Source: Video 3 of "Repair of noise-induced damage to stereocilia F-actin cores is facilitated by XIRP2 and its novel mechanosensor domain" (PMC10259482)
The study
The authors study damage to the actin cores of stereocilia in mouse hair cells, and what XIRP2 does there. As a test system in cultured cells, they use a focused laser to locally damage actin stress fibers in human foreskin fibroblasts and film tagged proteins.

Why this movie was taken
It is one of three matching movies, each with a different EGFP-tagged XIRP2 construct (full length, LIM domain alone, C-terminal domain alone). This one shows the C-terminal domain. Left panel ("Actin"): mApple-actin. Right panel ("Xirp2 c-term"): EGFP-tagged C-terminal domain, same region. Grayscale appears inverted, so darker means more signal. Spinning-disk confocal, channels imaged alternately, about 2 s between images, about 3.5 min in all; the printed clock (min:s) runs from 00:00 to 03:24. After about 30 s of steady state, a 5 µm line over stress fibers was illuminated with a 405 nm laser for 1.5 s. Scale bar 5 µm.

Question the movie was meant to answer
How do the actin fibers and the distribution of the XIRP2 C-terminal domain compare before and after local laser damage, if they differ at all?

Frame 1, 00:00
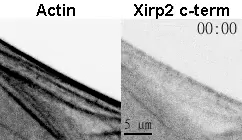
The fibroblast is holding its edge under steady tension with an intact set of stress fibers. In the mApple-actin channel, a thick, smooth cable runs along the free margin and several thinner bundles lie behind it, roughly parallel or fanning inward, with no gaps or frayed ends. From other work, stress fibers are bundles of actin filaments crosslinked by α-actinin, contracted by non-muscle myosin II and usually anchored at focal adhesions. Neither motors nor adhesions are labelled here, so the tension is inferred, though the taut margin fits it.

The EGFP-tagged XIRP2 C-terminal domain is mostly spread through the cytoplasm. It is only faintly enriched along the margin and one or two inner bundles, far less than actin is. This suggests weak or transient binding to intact fibers, or a mostly soluble pool; thicker cytoplasm could also add to the faint lines.

The laser will test what a local break changes. In other fibroblast studies, cutting or straining stress fibers exposes stretched actin filaments, and LIM proteins such as zyxin gather there within seconds to minutes, bringing in repair factors. This construct lacks the LIM domain, so the question is whether the C-terminal domain can recognise damaged actin by itself. This frame is the undamaged baseline.

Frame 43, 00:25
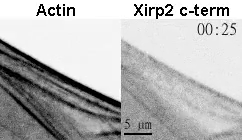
The fibroblast stays in mechanical balance through these 25 s. The marginal cable and the bundles behind it keep their course and thickness in the mApple-actin channel, with no gap, recoil or local thinning, so pull and anchorage appear matched along each fiber. The fine strands beside the innermost bundle vary in clarity from image to image, which is within the noise and not clear remodelling. A steady outline need not mean static filaments: in other cells, stress fibers exchange actin and crosslinkers over seconds to minutes while keeping their shape, which uniform labelling cannot reveal.

The XIRP2 C-terminal domain also keeps its distribution, mostly cytoplasmic with the same faint enrichment along the margin and an inner bundle, and no focal accumulation. Routine imaging light and normal contractile load are therefore not enough to concentrate it visibly at any site. A local change after the laser pulse, due at about 30 s, could then be attributed to damage.

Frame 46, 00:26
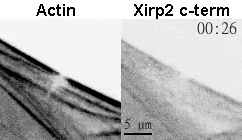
The fibroblast's outer stress fibers have just been hit by the laser, slightly earlier than the nominal 30 s. In the mApple-actin channel, the marginal cable now has a gap nearly 2 µm wide. A depleted strip runs inward from it, across the thinner bundles to the next thick one, which is narrowly interrupted. The innermost bundle, beyond the strip, stays continuous, so the injury is local.

The 405 nm light probably broke or weakened filaments, but it can also bleach mApple, so this gap alone does not prove severing. The cable ends still lie along their old course, with little sign of large recoil. Ends drawing apart, or a bending margin, would be better evidence of lost tension.

The XIRP2 C-terminal domain shows no accumulation at the cut. Its faint marginal line is interrupted there too, through EGFP bleaching, loss of its actin substrate, or both. It is too early to rule out recruitment, which in other fibroblast studies takes seconds to minutes for LIM proteins.

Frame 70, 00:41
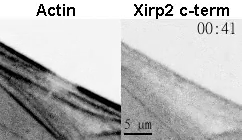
The marginal cable is now losing its mechanical continuity, so the laser did more than bleach mApple. Its ends barely separate until about 00:34, then draw apart, widening the gap from about 2 µm to about 5 µm. A fully cut elastic fiber usually recoils fastest at once; this delay suggests that a weakened core held briefly, then yielded under myosin pull. A faint actin line still spans the gap, probably leftover filaments or cell cortex. The margin also sinks inward by roughly half a micrometre, as expected if edge tension has dropped. The cut end of the thin bundle just inside begins to recede as well, so that bundle was also broken. By contrast, the narrow interruption in the deeper thick bundle stays about 1 µm wide, so that fiber may be mainly bleached or only partly damaged.

The XIRP2 C-terminal domain refills its bleached notch over about 8–10 s, consistent with a mobile, mostly soluble pool. Its faint marginal signal again spans the gap, but does not yet rise clearly above that of the neighbouring margin. Some 15 s after injury, and only about 7 s after the cable began to yield, recruitment to straining actin is not established; slower accumulation remains possible.

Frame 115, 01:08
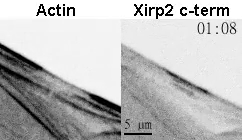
The fibroblast's failing marginal cable is still being pulled apart, and the XIRP2 C-terminal domain is now gathering on the strained remnant. The gap in mApple-actin widens from about 5 to 9 µm, more slowly toward the end, as tension is released or the thin bridging strand takes up load. Both cable ends retreat, but the one nearer the thick, dark segment moves about twice as far, so pull or anchorage is probably unequal.

The C-terminal domain appears there faintly by about 00:44, is clear by 00:50 and keeps strengthening, so the earlier lack of recruitment was a lag: nearly 20 s after the laser, but only about 10 s after the cable began to yield. Its main streak lengthens along the gap, and a weaker one follows the severed thin bundle just inside, whose end is also retreating. The thick cable ends are not enriched, so the domain is not simply tracking actin amount. The narrowly interrupted deeper bundle, hit but not widening, recruits none, so laser exposure alone seems insufficient.

The domain therefore needs no LIM domain of its own. It may bind stretched filaments directly, new actin (the bridging strand darkens slightly), or an unlabelled repair protein.

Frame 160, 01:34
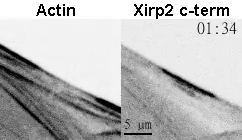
The fibroblast keeps loading the XIRP2 C-terminal domain onto the strained remnant of its marginal cable while the remnant yields ever more slowly. The mApple-actin gap grows from about 9 to 11 µm, roughly half the earlier rate, with no sudden recoil, so the weakened segment probably still carries load and creeps under myosin pull.

The domain's main streak darkens steadily and lengthens from about 9 to nearly 11 µm, its sharp ends staying close to the retreating cable ends. Stretching alone would thin out bound protein, so net recruitment must outpace that dilution. By the end its core reaches the darkest display level, so the true rise there is underestimated. The bridging actin stays thin and faint, making extra actin alone an unlikely explanation; altered or stretched filaments, or a repair protein bound to them, fit better. The streak along the severed thin bundle, still short of that limit, rises above background by about half.

The deeper bundle's interruption looks less distinct mainly because the fiber on either side has faded; actin inside it has not visibly recovered, and it recruits none of the domain. That fits a bleached mark or minor damage on slowly exchanging actin. Repair of the marginal cable is not yet evident.

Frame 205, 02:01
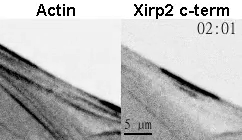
The fibroblast's damaged marginal cable is still yielding, only somewhat more slowly, while its remnant stays heavily loaded with the XIRP2 C-terminal domain. In mApple-actin the gap grows from about 11 to a little over 12 µm, roughly three quarters of the previous rate, and the margin keeps its course. The end nearer the thick, dark segment again retreats faster than the other. Myosin pull on the cable ends is probably increasingly resisted by the bridging strand, neighbouring bundles and cortex, but it is not yet balanced.

The domain's main streak lengthens to nearly 12 µm and becomes broader and more uniformly dark, so binding still outpaces stretch. Its core is at the limit of the display, which hides whether loading there is levelling off. The thin bundle's streak, below that limit, still strengthens by about a fifth, so recruitment has not stopped.

The bridging actin remains thin, with no thick cable re-forming, so retention of the domain does not mean completed repair. The deeper bundle still shows a narrow pale break at 01:56; its clearer continuity at 02:01 may be noise, so its recovery remains uncertain.

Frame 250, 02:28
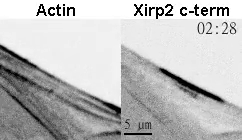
The fibroblast's damaged marginal cable has not reached balance. Its remnant keeps creeping, with the mApple-actin gap growing from a little over 12 to about 13 µm, again somewhat slower than before. Nearly all the lengthening is now at the cable end nearer the thick, dark segment, while the opposite end, which had also been retreating, stays almost fixed. The moving end may be pulled harder by myosin or be more weakly held, but neither motors nor adhesions are labelled.

The XIRP2 C-terminal domain's main streak extends mainly on the same side, by about 0.7 µm to just over 12 µm, so it keeps occupying newly exposed strand. Its core stays at the display limit, so further loading within it cannot be judged; but the thin bundle's streak is not at that limit and keeps strengthening, so the fibroblast is still recruiting the domain two minutes after injury.

The bridging actin darkens slightly although the undamaged innermost bundle slowly fades with imaging, so some actin is probably being added or exchanged there. It remains thin, so repair is still uncertain. The deeper bundle's narrow pale break persists, so its apparent continuity at 02:01 was probably noise.

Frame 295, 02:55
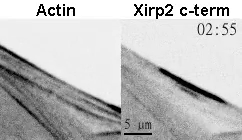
The fibroblast's marginal cable remnant is still creeping slowly under load, and the XIRP2 C-terminal domain stays on it without visible loss. The mApple-actin gap grows from about 13 to 14 µm, again mostly by retreat of the cable end nearer the thick, dark segment. This supports unequal pull or anchorage at the two ends. The rate is only slightly lower than in the previous interval, so the remnant has not yet settled into balance.

The domain's main streak lengthens by about 0.6 µm on that same side, and its opposite tip hardly moves. Binding sites therefore probably keep appearing where strand is newly drawn out. The thin bundle's streak goes on strengthening, so recruitment continues there too, while the deeper bundle still has its narrow break and recruits none.

Bridging actin remains thin, without a thick cable re-forming, although it holds its slight gain while the undamaged innermost bundle fades. More than two minutes after injury, the domain marks persistently strained or damaged actin, but this movie does not show that it repairs it.

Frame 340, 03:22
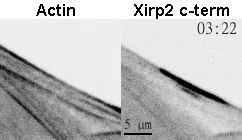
The fibroblast's damaged marginal cable is slowing further but has probably not reached mechanical balance. The mApple-actin gap is now between 14 and 15 µm; fading of the cable ends makes their last movements hard to place, but the XIRP2 C-terminal streak, which ends close to them, still advances by about 0.4 µm on the side of the thick segment. That is a little slower than before, while its opposite tip stays fixed. The margin bows inward at most slightly, and the bridging strand probably shares the remaining load with neighbouring bundles and cortex.

The domain remains on the remnant over about 13 µm, so it still follows the strand as it is drawn out, although saturation hides changes in amount within it. The thin bundle's unsaturated streak is again stronger, so the fibroblast is still adding the domain to damaged actin. The deeper bundle keeps its pale break without recruiting any.

Nearly three minutes after injury, no thick cable has re-formed. The domain has gone from mostly cytoplasmic to strongly concentrated on damaged, strained actin; whether it binds directly or aids repair remains open.

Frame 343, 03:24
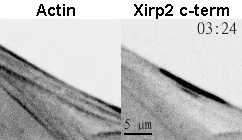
The fibroblast does not visibly change in these last 2 s, too short a time to test whether the marginal cable has truly reached balance. In mApple-actin the gap and the thin bridging strand hold their position, and the deeper bundle's slightly clearer course is within frame-to-frame noise. The XIRP2 C-terminal domain keeps both streaks, with the main one's tips unmoved, so nothing suggests sudden failure of the strand or release of the domain.

The movie ends with a clear before-and-after difference. Intact fibers carried little of the domain, whereas the yielding marginal remnant gathered it after a lag of roughly 20 s and still holds it almost three minutes after injury, although actin there stays sparse. The domain therefore probably recognises a damaged or strained state, directly or through an unlabelled partner, rather than actin abundance. Persistent binding without a rebuilt cable leaves its role in repair untested here.

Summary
The fibroblast's margin was held by a thick actin stress fiber, with thinner bundles behind it, probably under myosin tension. Until 00:25 these fibers were steady, and the XIRP2 C-terminal domain was mostly cytoplasmic with faint fiber enrichment. By 00:26 the laser had left a gap of about 2 µm in marginal mApple-actin. Bleaching could explain the first loss, but from about 00:34 the ends drew apart, to about 5 µm by 00:41, 9 µm by 01:08 and 14 µm by 02:55, ever more slowly. A thin actin strand still bridged them, so the cable yielded rather than snapping cleanly.

The C-terminal domain refilled its bleached notch in about 8–10 s. It was faintly enriched on the remnant by about 00:44 and clearly by 00:50, then lengthened as the strand was drawn out, reaching about 13 µm. From about 01:30 display saturation hid further loading in its core, but the unsaturated streak on the severed thin bundle kept strengthening to the end. By 03:24 widening had slowed without clearly stopping, and no thick cable had re-formed, although the bridging strand had gained a little actin.

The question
The movie answers clearly for distribution and only partly for mechanism. Actin was continuous before damage (00:00–00:25); afterwards the marginal cable was reduced to a thin strand between retreating ends (00:41–03:24). The C-terminal domain changed from diffuse to strongly concentrated on that strand, with a weaker streak on the severed thin bundle (01:34, 02:55, 03:24). Recruitment lagged the laser by nearly 20 s, but the start of yielding by only about 10 s. In the matching movies a gap also opens, yet neither the full-length protein nor the LIM domain gathers in it, which argues against a general effect of the laser or the EGFP tag. The construct therefore needs no LIM domain of its own, and the full-length protein may keep this activity masked. Unlabelled partners could recruit it. Direct binding to strained actin, and any role in repair, remain untested, and this is one cell per construct.

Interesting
1. The cable ends barely separated until about 00:34, then crept apart, and the domain became detectable about 10 s later. A weakened core may have yielded gradually under myosin pull, creating the binding sites. The delay is clear, its cause moderately likely. Test: vary laser dose, inhibit myosin with blebbistatin, and track unbleached marks along the fiber.

2. The domain filled the yielding strand almost from one cable end to the other, but spared the dense cable and the deeper bundle, whose break stayed about 1 µm wide. Strain or altered filament structure may matter more than laser exposure or actin amount. A LIM domain is not the only way to sense force on actin: α-catenin does so through a C-terminal motif (PMC7588232). The pattern is clear; the strain reading is moderately likely, since the deeper bundle may only have been bleached. Test: stretch cells without a laser, do matched 561 nm bleaching, and assay binding to purified filaments under load.

3. The cable end nearer the thick segment retreated about twice as far as the other between 00:41 and 01:08, and after about 02:01 it did nearly all the moving. Myosin pull or anchorage may differ between the ends. The asymmetry is fairly sure, its cause a guess. Test: label myosin II and paxillin, with traction-force microscopy, and repeat cuts at different positions.

